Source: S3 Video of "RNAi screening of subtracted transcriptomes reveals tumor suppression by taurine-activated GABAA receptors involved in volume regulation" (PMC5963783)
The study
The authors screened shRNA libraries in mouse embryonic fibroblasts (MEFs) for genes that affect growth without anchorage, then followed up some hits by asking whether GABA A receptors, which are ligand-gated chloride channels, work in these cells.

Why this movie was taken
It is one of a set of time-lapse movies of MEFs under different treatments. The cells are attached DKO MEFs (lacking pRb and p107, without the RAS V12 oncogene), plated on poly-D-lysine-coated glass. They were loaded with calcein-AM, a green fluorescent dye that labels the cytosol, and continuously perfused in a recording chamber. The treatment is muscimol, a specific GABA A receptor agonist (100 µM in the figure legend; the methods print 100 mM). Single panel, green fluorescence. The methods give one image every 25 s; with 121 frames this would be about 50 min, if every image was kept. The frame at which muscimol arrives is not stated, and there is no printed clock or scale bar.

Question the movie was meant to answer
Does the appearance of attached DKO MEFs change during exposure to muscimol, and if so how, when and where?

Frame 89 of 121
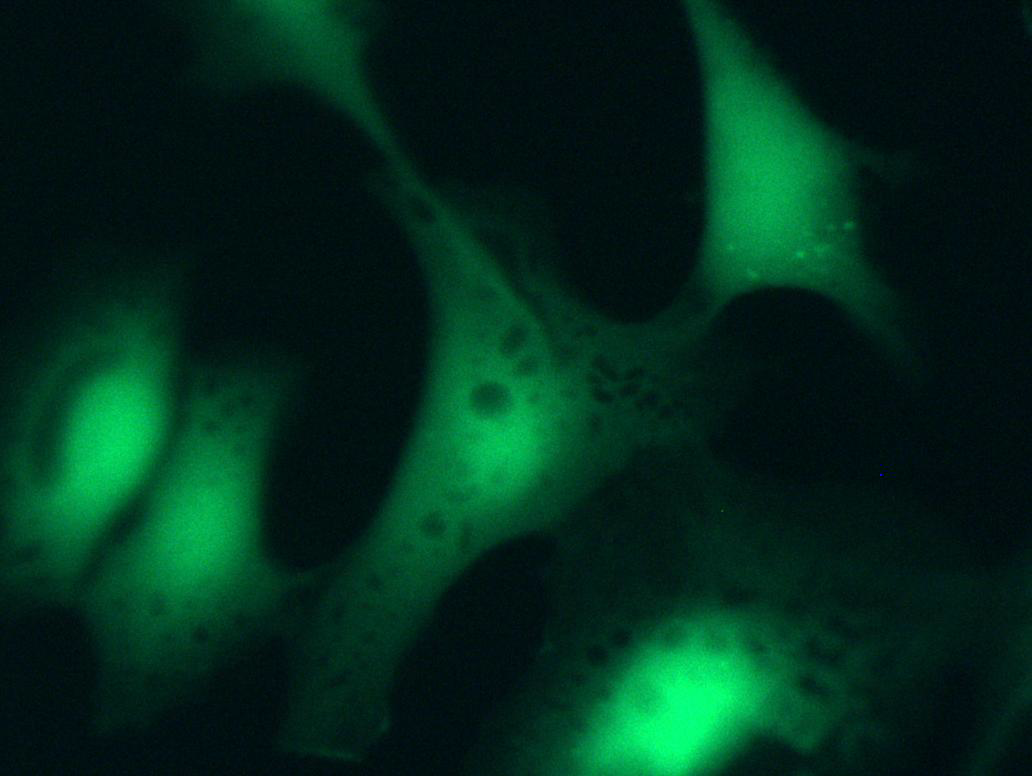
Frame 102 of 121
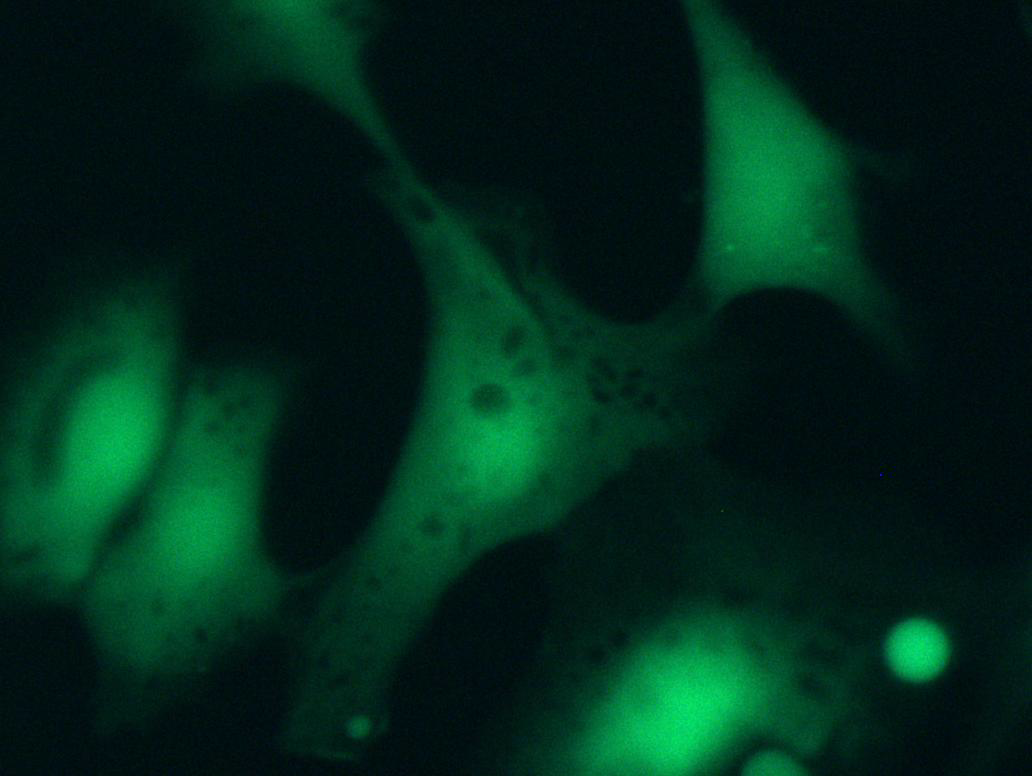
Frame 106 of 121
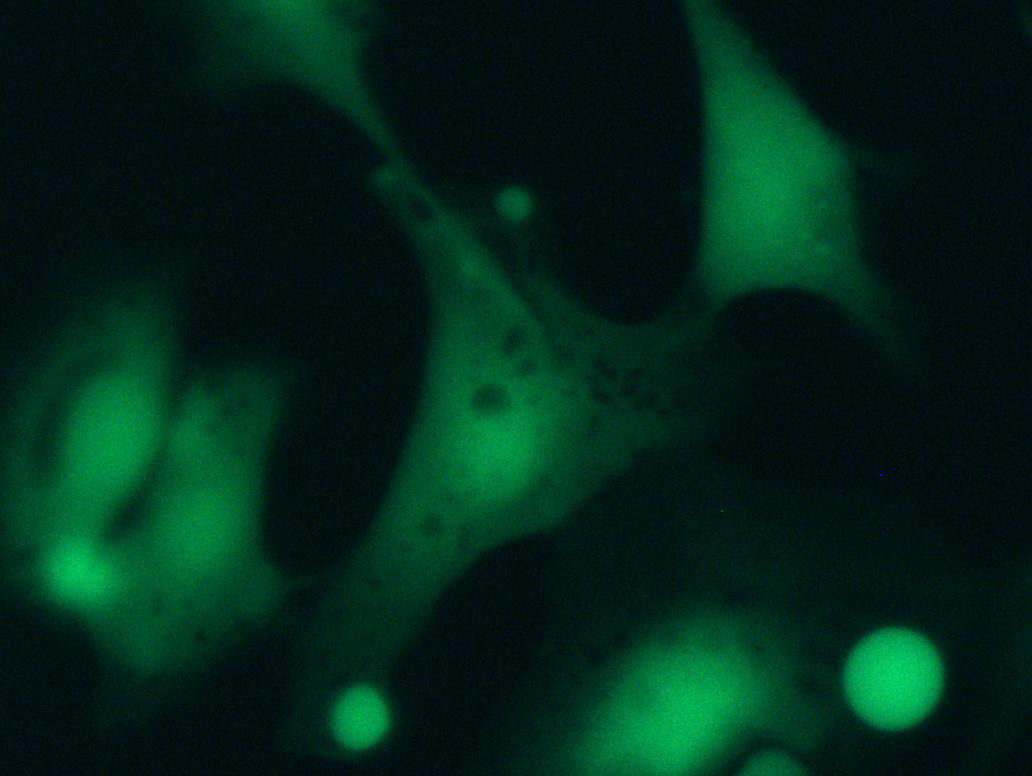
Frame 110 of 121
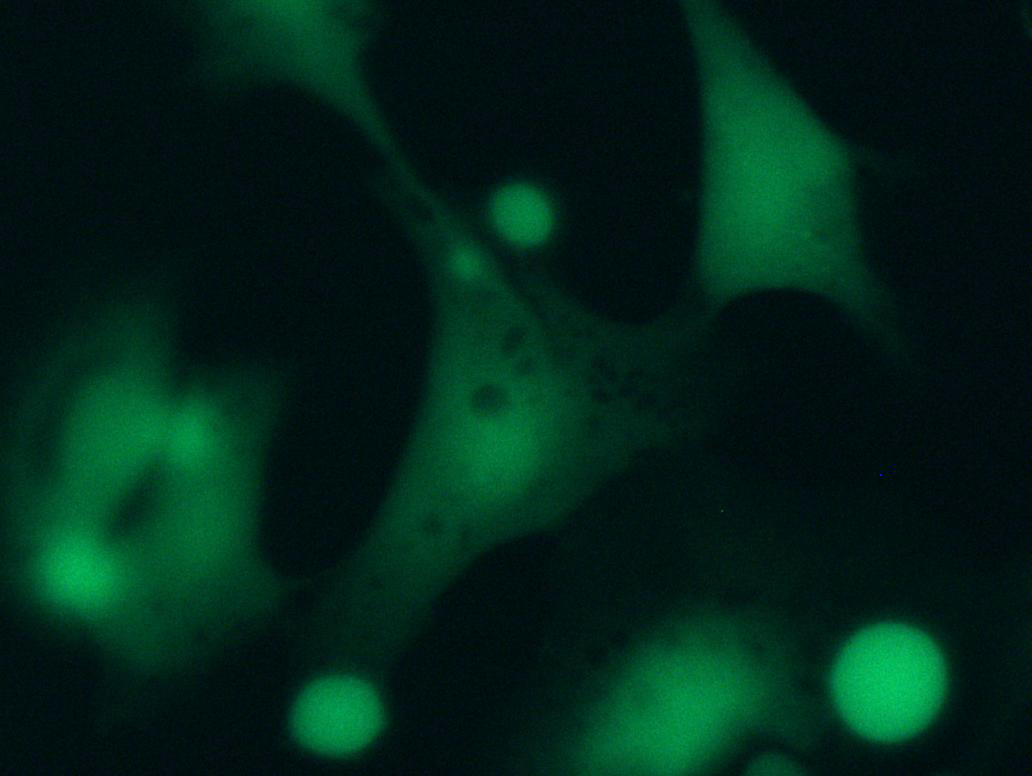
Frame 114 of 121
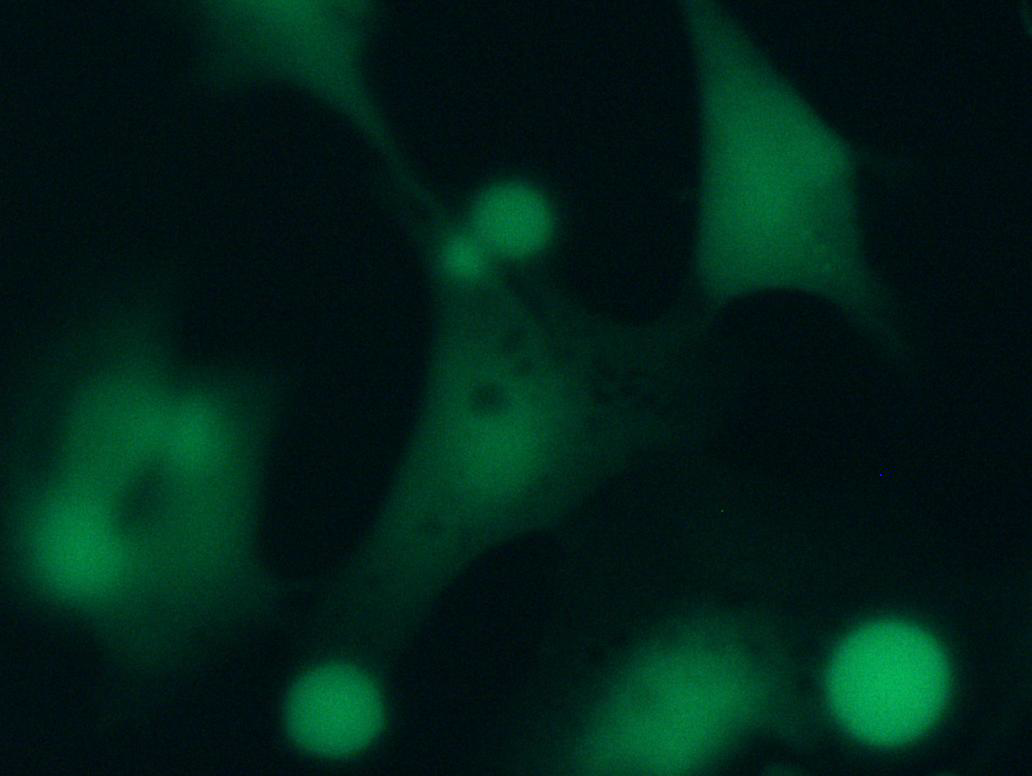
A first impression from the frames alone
Thin lamellae brighten relative to the cell bodies before any bleb is visible on these cells. Seen: around frames 97-103 the periphery of both left cells looks brighter and better defined, while their domed centres dim. By frames 106-110 the domes no longer stand out and the dark arc beside the far-left body has filled in. The clear bulges appear only at frames 103-106. Established: widefield calcein signal rises with thickness at a given dye concentration. Inference: the lamellae may swell, or cytosol may move out of the dome into them, before membrane detaches. The notes treat blebs as the first response and say outlines hold; volume may shift earlier inside an unchanged footprint. A focus jump near frames 93-97 could cause part of this.

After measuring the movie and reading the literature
Thin cell edges brighten before blebs appear
In one movie of fibroblasts exposed to muscimol, thin margins of three of five measured cells gained dye signal while their thick centres lost it, several minutes before those cells pushed out balloon-like blebs; the cause was not tested.

The deciding test, cell height or volume, cannot be run on this footage, and the closest replicate, taurine movie S2, came out against the finding: 0 of 4 lamella/dome pairs rose before its blebs. What remains is a clear change in part of one muscimol movie.

Calcein signal reflects thickness times concentration. In 3 of 5 measured cells, margin rose relative to body before that cell's own bleb. In the left pair, the far-left cell's left lamella reached 1.22 and its neighbour's lower lamella 1.19 by frame 101, with domes at 0.87 and 0.89; their first distinct bleb is at 103. The rise accelerates at frames 87-91 after a slower climb, so it starts before the reader's frame 93. The centre cell's right margin rose 13% relative to its body. The upper-right cell barely changed, and the lower-right cell, first to bleb at 93, went the other way.

The brightening is a band. The neighbour's tail and extreme tip dimmed, and the dark arc kept its dip until 103; its later flattening accompanies general dimming and blur.

Focus is an unlikely cause. Sharpness and position are steady, refocus steps moved left-pair ratios by at most about 4% against 15-24% here, and the gap and empty strip beside the domes did not brighten. For the left pair, a uniform added layer fits better than blur or haze, though it leaves about half the scaling-only error. Field totals near 0.96 agree with redistribution, but the upper-right field lost 10% without a visible bleb, so dye or light loss is also present.

The inference is that part of the margin thickens as cytosol arrives from the body. Net water entry, chloride entry and a causal link to blebs are untested. Margin retraction pushing cytosol outward is not excluded: the footprint shrank 1.8%.

In S1, 4 of 4 thin regions gained 4-14% before the first bleb with flat domes, mostly briefly. S4 and S5 lack the shift; S6 is too noisy to judge. S1's treatment label is uncertain, since Fig 4B appears by eye to show the same cells under taurine.

The source paper describes dye held in protrusions from pseudopods, with no earlier stage in the passages and Figs 4 and 5 examined. Non-uniform swelling after osmotic shock is known. What is left as new is a possible pre-bleb margin-filling stage in some cells.

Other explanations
(1) Margin retraction or actomyosin contraction pushing cytosol outward without net water entry, 0.2: edge shift about 1 px over frames 90-102, footprint -1.8%; not excluded. (2) Refocus or drift, 0.1: sharpness steady, vacuole contrast kept to 102, refocus steps small, blur fits poor; the gap between domes falls 58 to 53 and the strip beside B falls 2.2 to 1.4. Against this dismissal: B top refocus step reached -4.2%. (3) Haze from a forming out-of-focus bleb, 0.05: could add light at the A/B junction after frame 100, not rises at 88-99 or margins over 100 px away. (4) Bleaching, display scaling or saturation, 0.02: at similar grey level some regions rise (A left, base 30) and others fall (upper right, base 45, 0.92); chosen ROIs unsaturated except lower-right body. (5) Calcein dequenching or dye release from organelles, 0.03: not tested; would not obviously favour margins.

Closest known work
Nearest opened: PMC5963783 (source) reports dye and volume moving into blebs from pseudopods; left as new is only an earlier margin-brightening stage in 3 of 5 cells of one movie. PMC8649806 (opened, passages): HeLa height after osmotic shock, non-uniform swelling, mostly larger absolute displacement at taller points; differs in having no agonist and no bleb precursor in the passages read. Abstract only: PMC6391022 (zebrafish germ-cell blebs fill by redistribution at constant total volume, during bleb inflation); PMC3758302 (swelling and blebbing distinct; neurons stiffen before bleb damage); PMC13008352 (deformation drives intracellular flows lasting seconds); PMC3648797 (migrating cells swell before the soma moves).

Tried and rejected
Focus jump at 93-97: none in sharpness or position. Blur and haze models: poorer fit. Universal precursor: rejected, 3 of 5 cells and 0 of 4 S2 pairs. All thin cytoplasm brightening: rejected, tail and tips dim. Arc filling as independent evidence: rejected before 103. Imaging alone as cause: S4 and S5 of similar length show no such shift, though light dose was not matched; S6 is too noisy to count.

